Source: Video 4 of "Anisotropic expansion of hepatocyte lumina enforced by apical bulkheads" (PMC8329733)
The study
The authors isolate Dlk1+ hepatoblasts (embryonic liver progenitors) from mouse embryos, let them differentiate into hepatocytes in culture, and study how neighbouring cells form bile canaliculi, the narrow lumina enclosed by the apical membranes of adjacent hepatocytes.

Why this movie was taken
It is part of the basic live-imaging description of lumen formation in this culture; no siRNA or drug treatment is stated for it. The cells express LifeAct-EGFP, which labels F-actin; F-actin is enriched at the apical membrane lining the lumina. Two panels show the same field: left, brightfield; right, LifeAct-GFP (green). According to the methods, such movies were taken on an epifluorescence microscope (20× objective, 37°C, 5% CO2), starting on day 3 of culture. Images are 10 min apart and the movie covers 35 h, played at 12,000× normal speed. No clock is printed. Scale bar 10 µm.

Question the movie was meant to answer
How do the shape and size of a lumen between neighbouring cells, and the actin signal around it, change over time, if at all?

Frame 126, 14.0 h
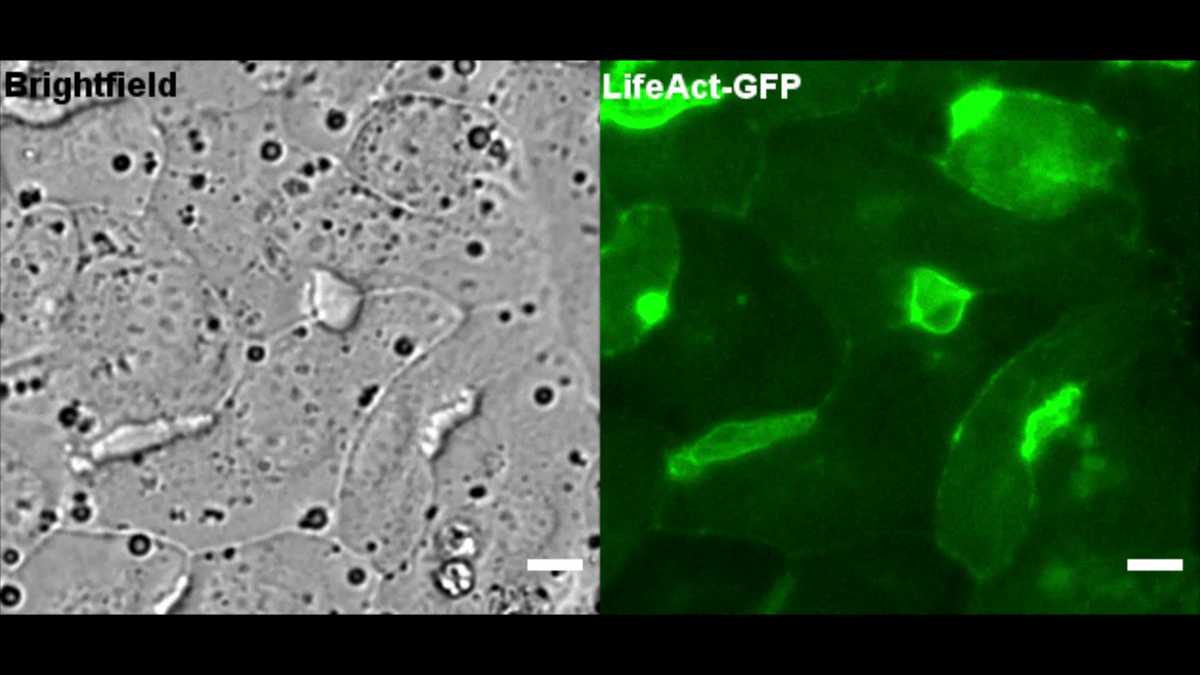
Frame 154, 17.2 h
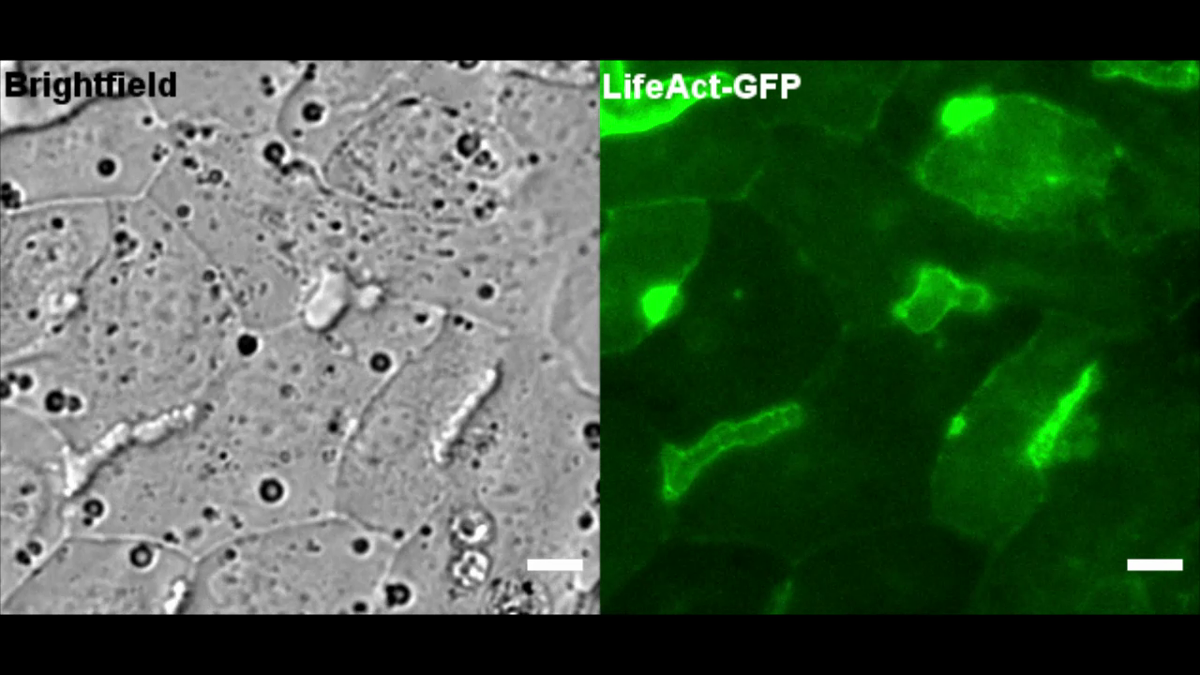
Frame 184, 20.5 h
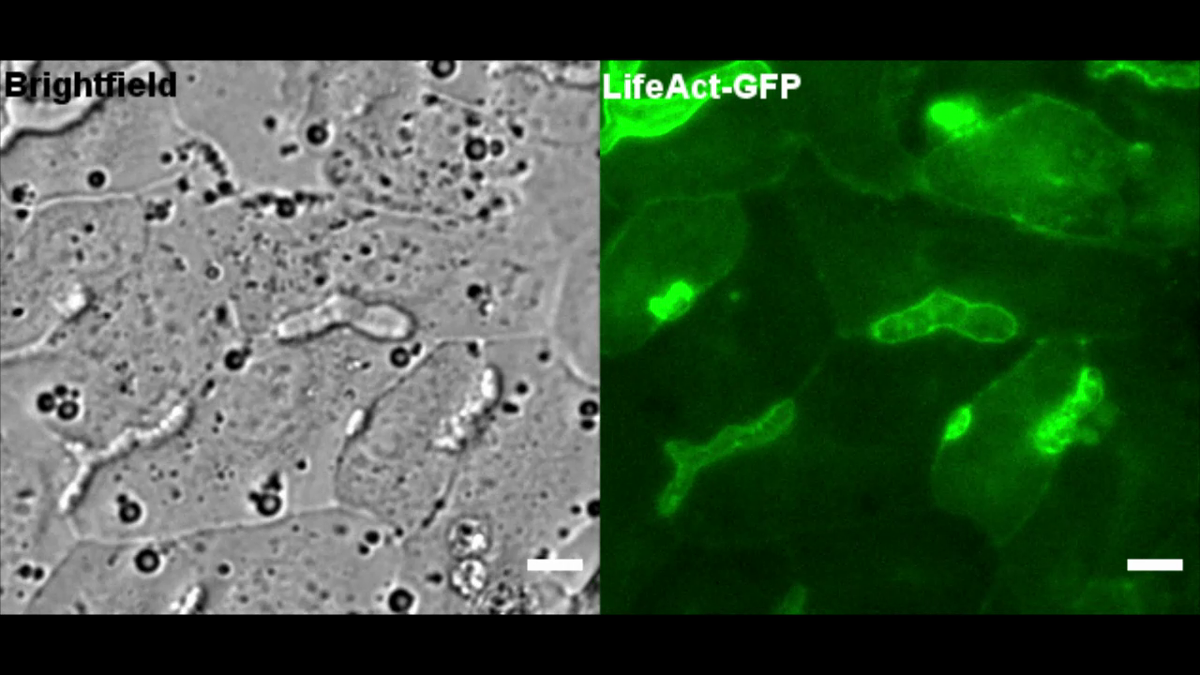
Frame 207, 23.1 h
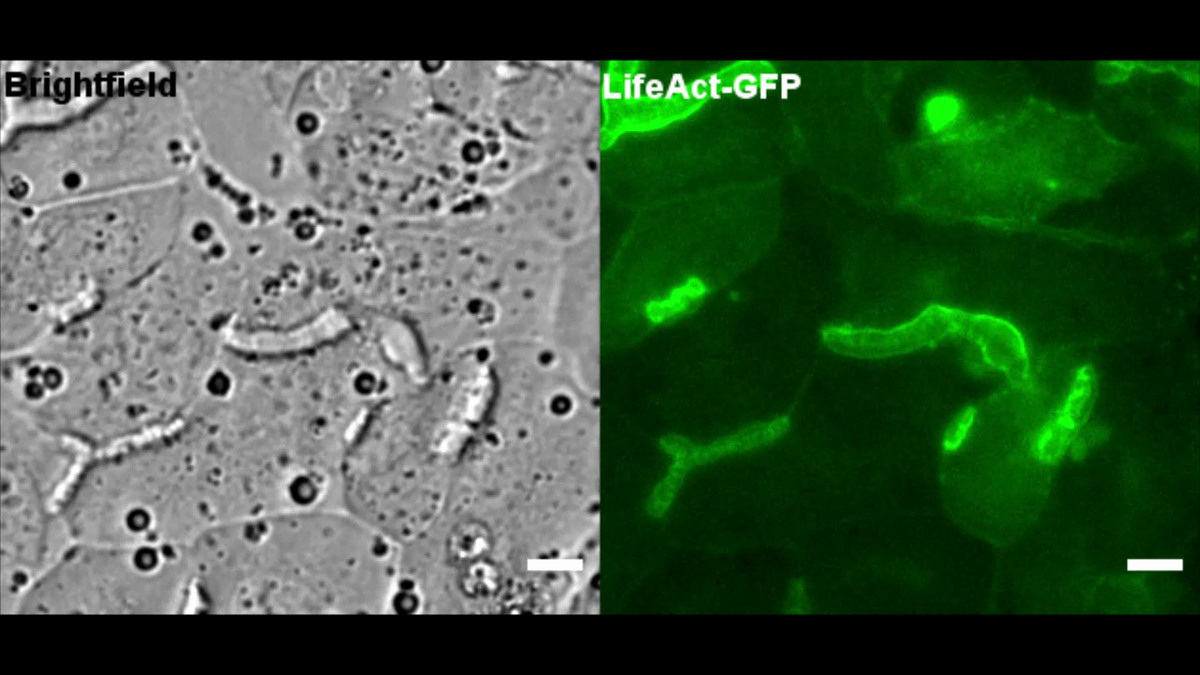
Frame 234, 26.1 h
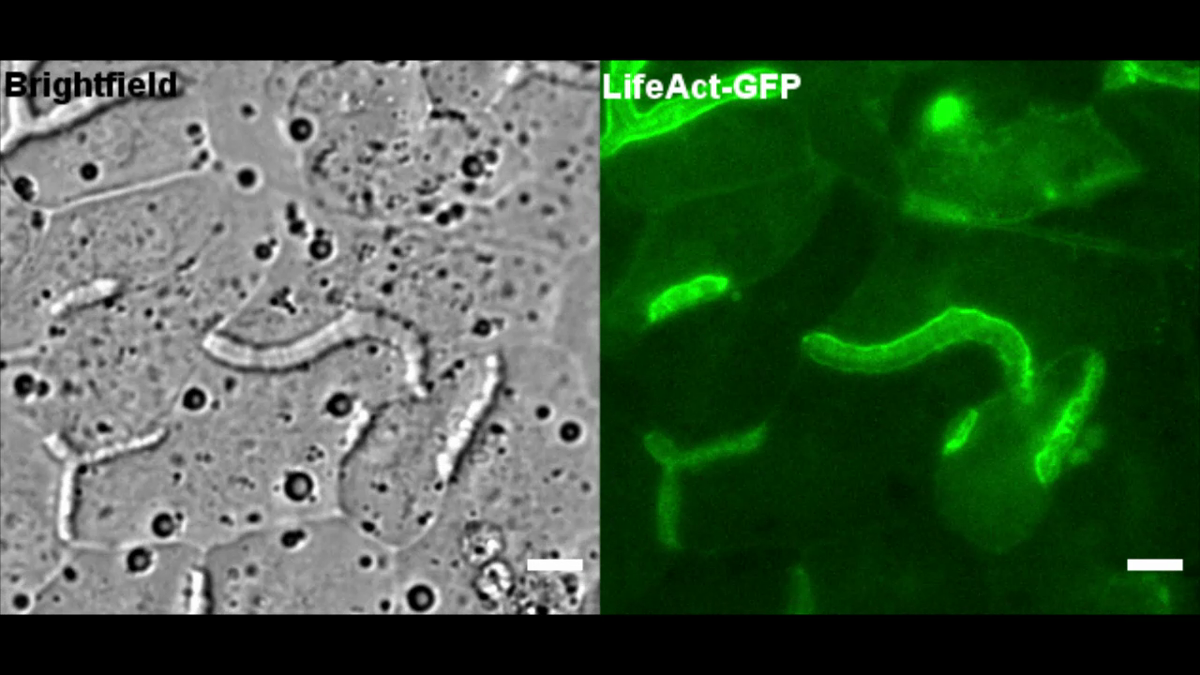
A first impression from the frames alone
Droplet release pauses while the lumen elongates fastest. Seen: no droplet is recognised between about 19.1 and 24.8 h, the period in which the outline grows from about 27 µm at 20.5 h to over 40 µm by 23.1 h. Droplets are frequent before it, and return as length levels off near 50 µm. Inference: adding apical surface along the border may accommodate secreted fluid and lower pressure, so elongation and venting could be alternative outlets. The notes describe both behaviours but not this possible exchange. It is one lumen and could be coincidence.

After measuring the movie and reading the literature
Liver lumen stops shedding droplets while lengthening
One narrow space between cultured liver cells shed droplets ten times, usually shrinking slightly as it did, and shed none for about six hours while it doubled in length; but it also went hours without droplets when not lengthening, and the available tests do not show that the two are linked.

Hepatocytes seal a narrow lumen between them. In this movie one lumen first swells into a compact body and then becomes a tube. The first reader saw droplets leave it, stop during its main elongation and return, and proposed that elongation and venting are alternative outlets for fluid.

The proposal first: its tests came out against it or cannot be run. The elongation rate in the hour before each droplet is no lower than at shifted times (p = 0.25 in the venting period, 0.31 from 3 h on). A lower rate at droplet onset (p = 0.018 in a period chosen afterwards, 0.12 over the movie) partly reflects shrinkage caused by the droplet. None of 10 droplets falls in the 4.0 h above 3 um/h, but chance gives that with p = 0.26, and by midline length one does. A gap this long arises in 31% of random placements. The lumen also released nothing for its first 11.7 h, of which 5-11.6 h saw almost no growth, nor after about 31 h; and 2 of 10 droplets left while it was lengthening. Many venting lumina would be needed; none of the five other movies opened offers one.

The observation itself holds. All 209 distinct images were inspected. Ten onsets were found, five before 18.2 h and five from 24.5 h, with 34 consecutive images between without a droplet. A detector scoring 10 of 10 visible events finds nothing comparable in the gap. Meanwhile the lumen lengthens from 21 to 43 um, partly by opening into a side lobe.

The droplets look like lost lumen contents: area steps down at 10 of 10 onsets, with either of two thresholds (shift p = 0.005), although only 3 or 4 steps stand out singly. Four of 6 brief actin brightenings coincide with or come one image before a droplet; two do not, and 6 of 10 droplets have none. Contraction and inward blebbing are therefore inferred, as pressure, myosin and membrane were not imaged.

The paper describes only a sphere adjusted into a tube. Its Fig. 2c shows the 18.3 h droplet unmarked; Figs 1 and 6 mark none. Cycles of swelling, vesicle budding and collapse under bile acid (PMC10481669) and pressure-induced inward blebs (PMC9930133) are published. What remains new is a timed series from one lumen in a culture with no stated drug.

My judgement: a real pause in a known kind of event, in one lumen, with no demonstrated link to growth.

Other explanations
1. Exchange as proposed: elongation lowers pressure and suppresses venting (about 12%). FOR: 0 of 10 droplets in the fastest 4.0 h; droplets return on the length plateau. AGAINST: tests (a)-(c) above; no droplet for the first 11.7 h, including 5-11.6 h when length and area were nearly flat (0.07 um/h, 1.6 um2/h), nor from about 31 h on; 2 of 10 droplets (16.17, 18.17 h) fall while the lumen goes from 15.5 to 21.3 um, one after an hour at 3.2 um/h.
2. Common cause (about 14%): return of transverse bulkheads or a change in contractility both stops venting and lengthens the lumen. FOR: striped tube reappears on the left arm at about 21-22 h; bulkheads are reported to raise the pressure tolerated before blebbing. AGAINST: 5 of 10 droplets come after 24.5 h from a striped tube; an actin brightening at 21.17 h gave no droplet.
3. Droplets missed in the gap (about 4%). FOR: single plane, low NA, small droplets unresolved. AGAINST: detector finds 10 of 10 visible events; 34 images inspected.
4. Side compartment joining: a lobe behind a bright actin wall at 18.2-19.7 h becomes continuous by about 20.3-21 h. This adds to measured length and could buffer pressure; it does not compete with the gap being real.

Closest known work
Nearest: PMC10481669 (opened, passages): under the bile acid DCA most canaliculi of primary hepatocytes go through repeated cycles of swelling, vesicle budding and collapsing. Same: repeated budding with shrinkage. Differs: drug-induced, not related to elongation.
PMC9930133 (opened, passages): fluid injection gives inward apical blebs at about 20% widening; bulkheads raise the pressure tolerated. Differs: acute injection.
Gupta et al. 2017, J Hepatol (not opened; described in the two papers above): contraction-driven bile-regurgitative vesicles in cholestasis.
PMC4743477 (opened): summarises Reif et al. 2015, repeated swelling and collapse for about 30 h after plating. No droplets.
PMC8329733 (source, opened).
Left as new: ten timed droplets from one lumen in a culture with no stated drug, and one gap overlapping elongation. No paper found relates venting to elongation.

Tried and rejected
First segmentation followed a neighbouring bright cell, discarded; the second was checked by overlay. Repeated frames removed. Threshold artefact in the area steps: rejected with a fixed threshold. Same-time rate test: demoted because droplets themselves shorten the outline; the preceding-hour test is null. Whole-field flicker for the actin brightenings: rejected, rest of field within about 1 grey level for four tested. Detector hits near 22.2 and 33.67 h: no droplet on zoom. First 3 h of outlines are noisy. GFP saturation limits brightening amplitude. The left lumen of the same movie, viewed every 20 min, lengthens and branches without evident droplets.

